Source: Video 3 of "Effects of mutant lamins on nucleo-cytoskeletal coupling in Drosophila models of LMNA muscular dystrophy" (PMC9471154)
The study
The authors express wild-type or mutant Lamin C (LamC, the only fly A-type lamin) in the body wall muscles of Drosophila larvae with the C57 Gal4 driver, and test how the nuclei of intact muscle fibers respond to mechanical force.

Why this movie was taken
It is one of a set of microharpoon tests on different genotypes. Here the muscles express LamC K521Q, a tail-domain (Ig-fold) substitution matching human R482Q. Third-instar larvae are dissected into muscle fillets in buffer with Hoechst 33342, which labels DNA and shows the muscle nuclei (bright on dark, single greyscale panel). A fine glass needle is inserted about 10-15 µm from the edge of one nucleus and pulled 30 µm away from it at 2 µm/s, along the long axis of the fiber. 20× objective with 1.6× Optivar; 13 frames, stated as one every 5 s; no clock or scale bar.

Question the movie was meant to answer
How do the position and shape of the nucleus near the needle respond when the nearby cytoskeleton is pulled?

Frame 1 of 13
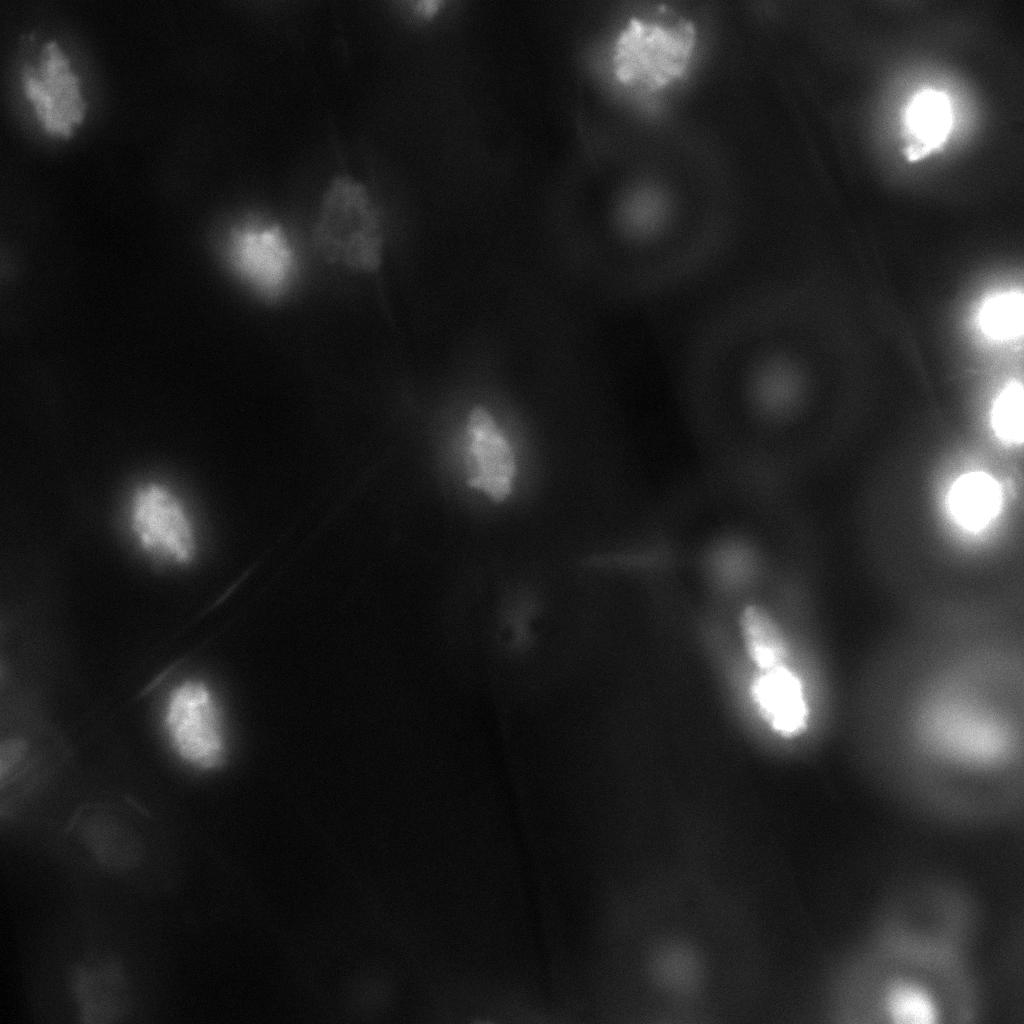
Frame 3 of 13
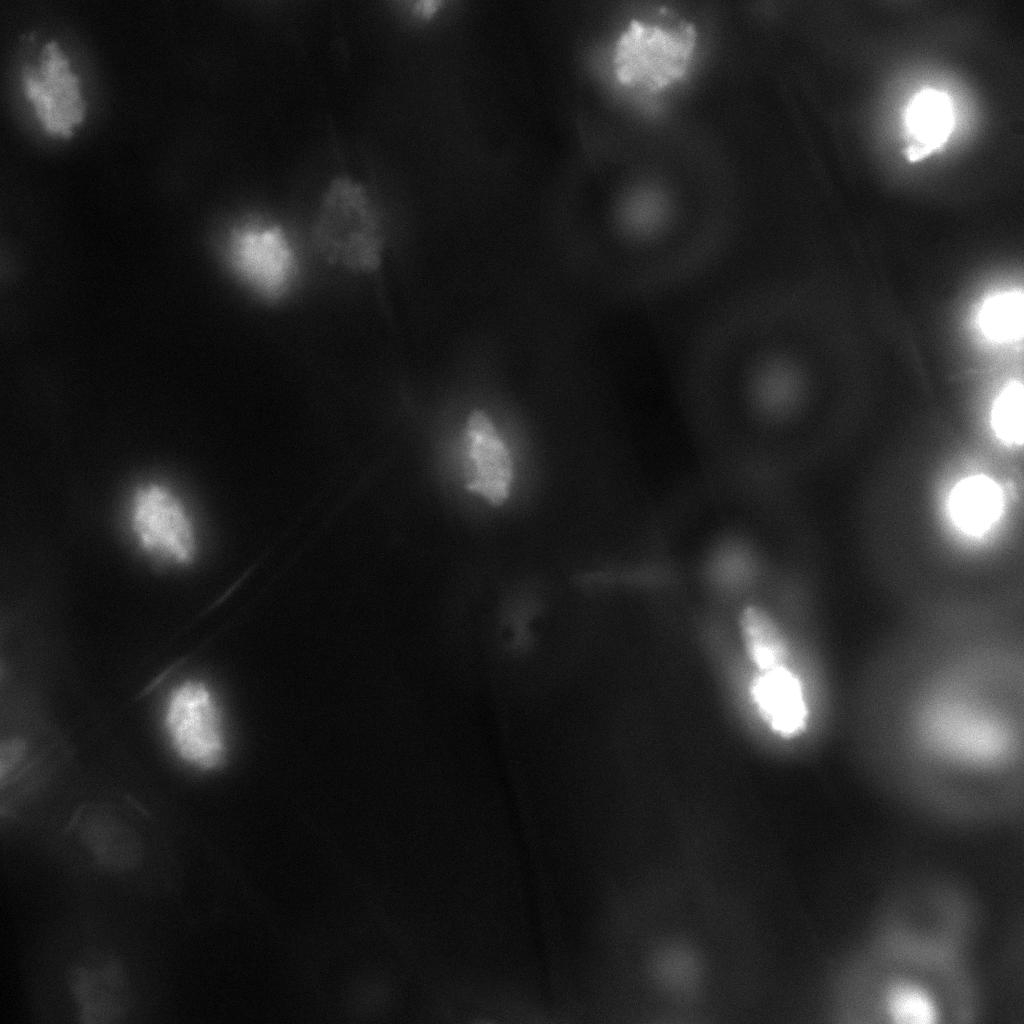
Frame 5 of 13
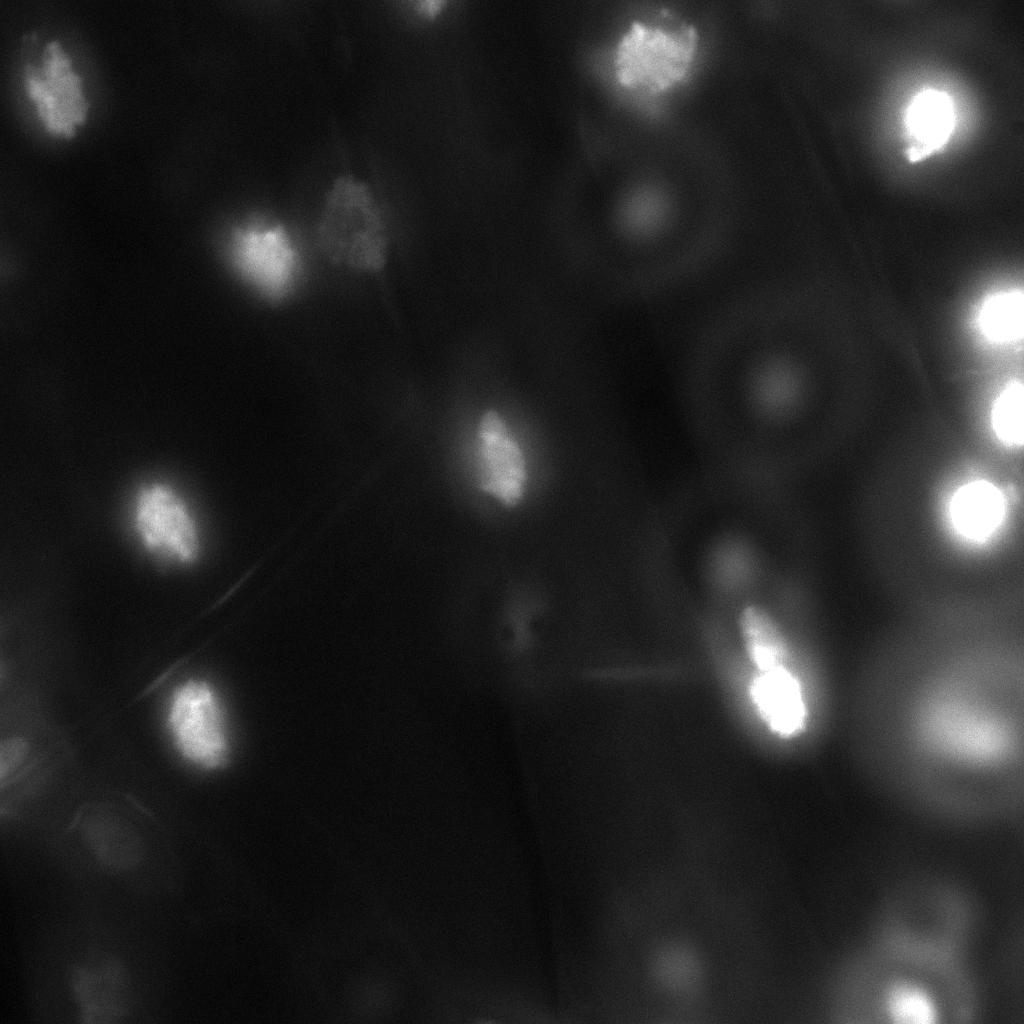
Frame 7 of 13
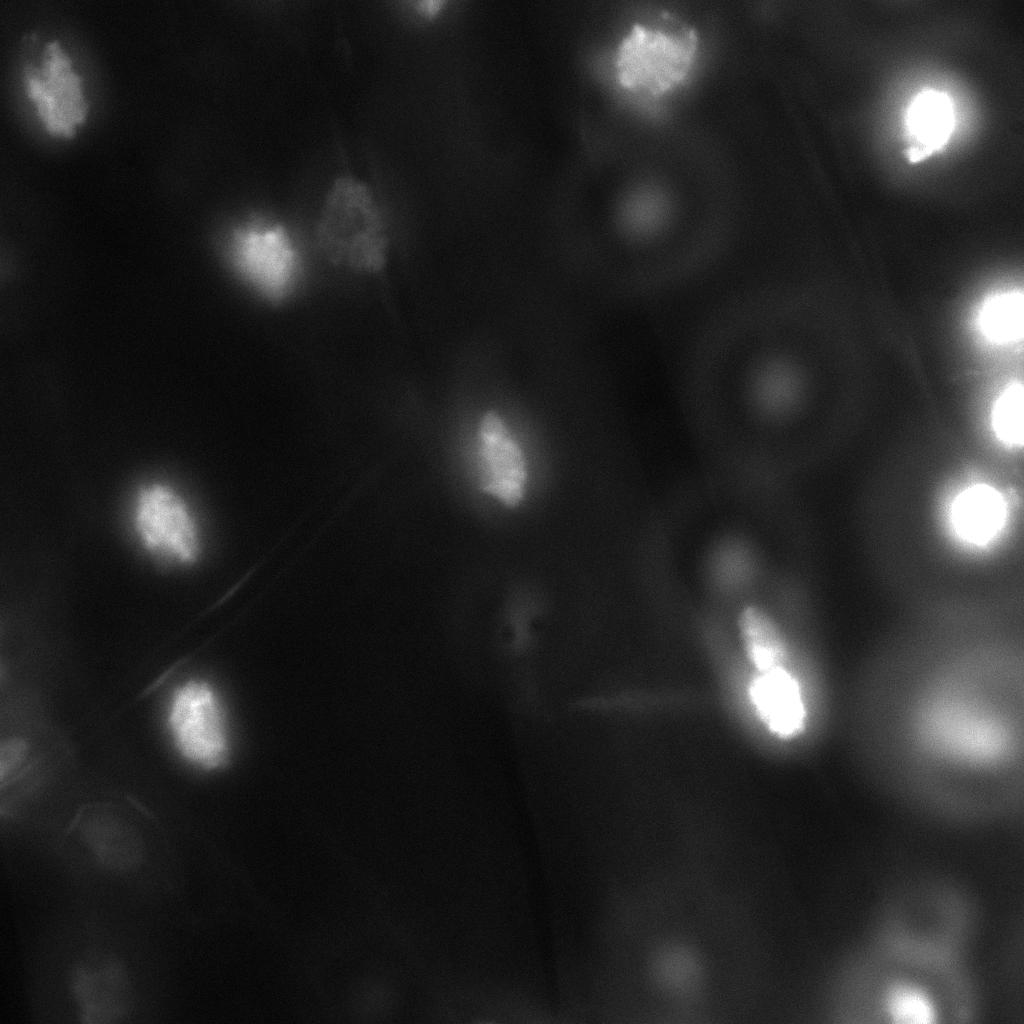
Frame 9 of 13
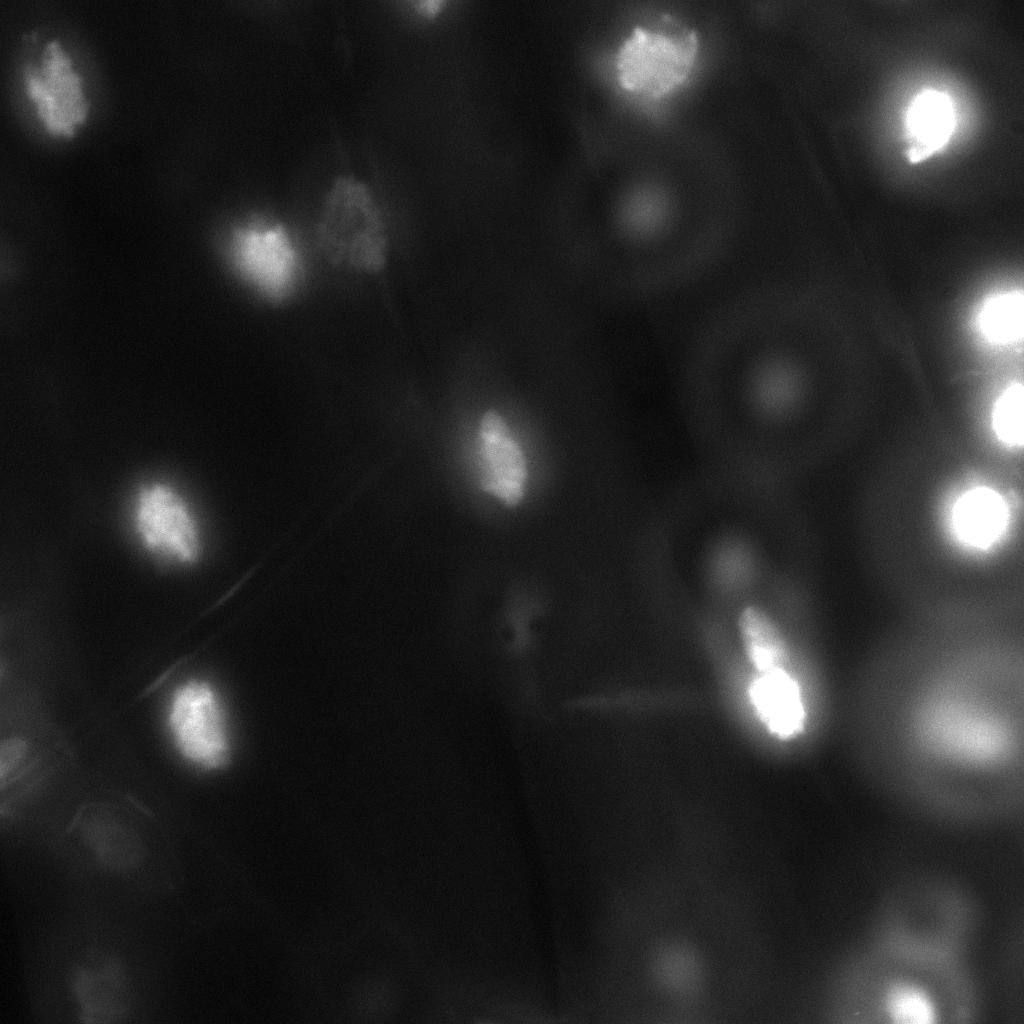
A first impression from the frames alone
Nuclear response comes in phases: a tiny axial step, then one sideways jump, then almost no response to the rest of the pull. Seen: the needle has covered a little under half its travel by frame 4, yet almost all the sideways motion of the nucleus under load happens between frames 3 and 4. The remaining travel adds little. The small axial gain of frame 3 seems not to grow, and may even reverse slightly, when the sideways jump occurs, before a small axial gain later. Inference: the link may have gripped briefly and then slipped, sheared or torn near frames 3-4. A continuously weak spring should instead move the nucleus in proportion to the needle. If so, the low final displacement would report an early yield and not low coupling throughout. The axial changes are near the limit of reading by eye.

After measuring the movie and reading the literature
Nucleus follows the needle, then lets go early
In this one filmed mutant fly muscle the nucleus at first follows a pulled needle as far as in the five other films opened, then something gives way early in the pull, the fibre edge springs sideways along with the nucleus, and the nucleus hardly follows the rest.

What cannot be settled comes first: with only DNA labelled and frames 5 s apart, this movie cannot show directly whether the needle lost its grip or the nucleus lost its link. It is also one nucleus and one pull.

The phases themselves are real. While the needle made its first 17 px (3.6 µm) the nucleus moved 4.1 px along the pull, against 0.2-0.3 px of idle change. As the needle went on to 67 px the nucleus gained nothing in image y and jumped 13 px (2.7 µm) sideways; the rest of the pull added about 3 px, partly lost during the hold. Nuclear per needle motion was 0.24, -0.03, 0.05, 0.04. The slight reversal disappears when motion is resolved along the tilted fibre.

In 6 of 6 movies the first step is similar (0.24 here, 0.15-0.27 in the other five). Afterwards this nucleus followed 0.01 of the remaining travel, against 0.30-0.43 in Videos 1, 2, 4 and 5. Early yield recurs in 1 of 5 other movies, Msp300 RNAi (0.21, 0.28, 0.00, -0.06), with weak late slowing in one control, Video 5. So in this movie the low endpoint does reflect an early yield, as the reader inferred.

What yielded was probably the needle's grip on the fibre. The fibre edge sprang sideways with the nucleus in 4 of 4 bands, by 4.5-9.3 px against at most 0.5 px before. In Video 7 the one companion nucleus that had been following stopped in the same interval as the test nucleus, and in Video 5 both companions slowed with it; a break at one nuclear envelope would not do this. Withdrawing the needle gave a second jump in the same direction (17 px), as in Videos 2, 4 and 5 (12.6-17.9 px), which fits a sideways push stored at insertion.

Some measurements go against this. Videos 1 and 7 jump only 3-4 px on withdrawal, so a stored push is not general. The edge moves on at frame 5 when the nucleus does not. A streak trails the needle, and the nucleus recoils 6.7 px at withdrawal, so grip was not wholly lost. The patch correlation (0.88, or 0.67 without the test nucleus) uses overlapping patches, and its y part is only 0.39. And both low-displacement genotypes filmed are the ones that yield, which suits a biological difference, though with one movie each.

The paper plots endpoint y displacement only (Figs 4C, 7A), and its exclusions do not name loss of grip during the pull. Its supplement adds no time course, and searches found none; the original method papers were out of reach. Whether the mutation lowers a yield point is untested here.

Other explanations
1. Failure of the link between nucleus and cytoskeleton, above a load, as the main event: about 20%. For: normal initial following; 2 of 2 filmed low-displacement genotypes (K521Q, Msp300 RNAi) yield early, against 0 of 3 in Videos 1, 2, 4 and a weak late case in Video 5; the paper finds lost microtubule cages in both. Against: the fibre edge moves with the nucleus, and a companion nucleus stops together with the test nucleus in Video 7. One movie per genotype.
2. Pull geometry as sole cause: about 10%. The needle goes down the image while the fibre is tilted about 15 degrees, which is some 38 px across the fibre over the pull. Tilt was not compared across movies; the paper accepts up to 30 degrees.
3. Continuously weak spring: <3%. Excluded in this movie by the interval ratios.
4. Drift, focus or tracking noise: <2%. Idle frames, two trackers and the edge agree; any field shift is about 1-2 px against 13.
5. Muscle contraction: <3%. A top nucleus creeps about 1 px per frame, continuing after removal, with no step to match. The paper excluded fibres that retracted.

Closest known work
Nearest opened: PMC9471154, the source. Same: low final y displacement in K521Q and Msp300 RNAi, read as partial uncoupling. Left as new: the time course within a pull (normal first step, then early yield), the sideways jump shared with the fibre edge, and companion nuclei stopping together.
PMC12308074 (opened at keywords): LINC-dependent strain partition in stretched epithelia; no needle, no yield found.
PMC12611788 (opened at keywords): contraction-nucleus strain coupling in LMNA cardiomyocytes; no harpoon or yield passage found.
PMC6606767 (opened): DYT1 fibroblast mechanics; no match for harpoon, microneedle or displacement.
PMC7117910 (search listing only): microneedle pulls on the spindle, a different structure.
The method papers by Lombardi 2011 and Fedorchak & Lammerding 2016 could not be reached; they may discuss needle slip.

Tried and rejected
Proportional weak spring: rejected. Axial reversal: rejected as an axis effect. Jump of the nucleus alone: rejected. Sideways needle motion as cause: the visible tip went from 574-587 px at frame 2 to 572-576 at frame 4, a threshold-dependent reading that is null or leftward, opposite to the nucleus. Failed or unused measurements: first edge minimum-finding was erratic at y=700 and gave only about +3 px at y=860; a first edge correlation returned only NaN through a coding fault and was replaced; needle rows after removal are meaningless; dust tracks fail where the needle overlaps them; template and segmentation differ by up to about 8 px for the deforming Video 2 nucleus, which leaves it non-yielding either way.

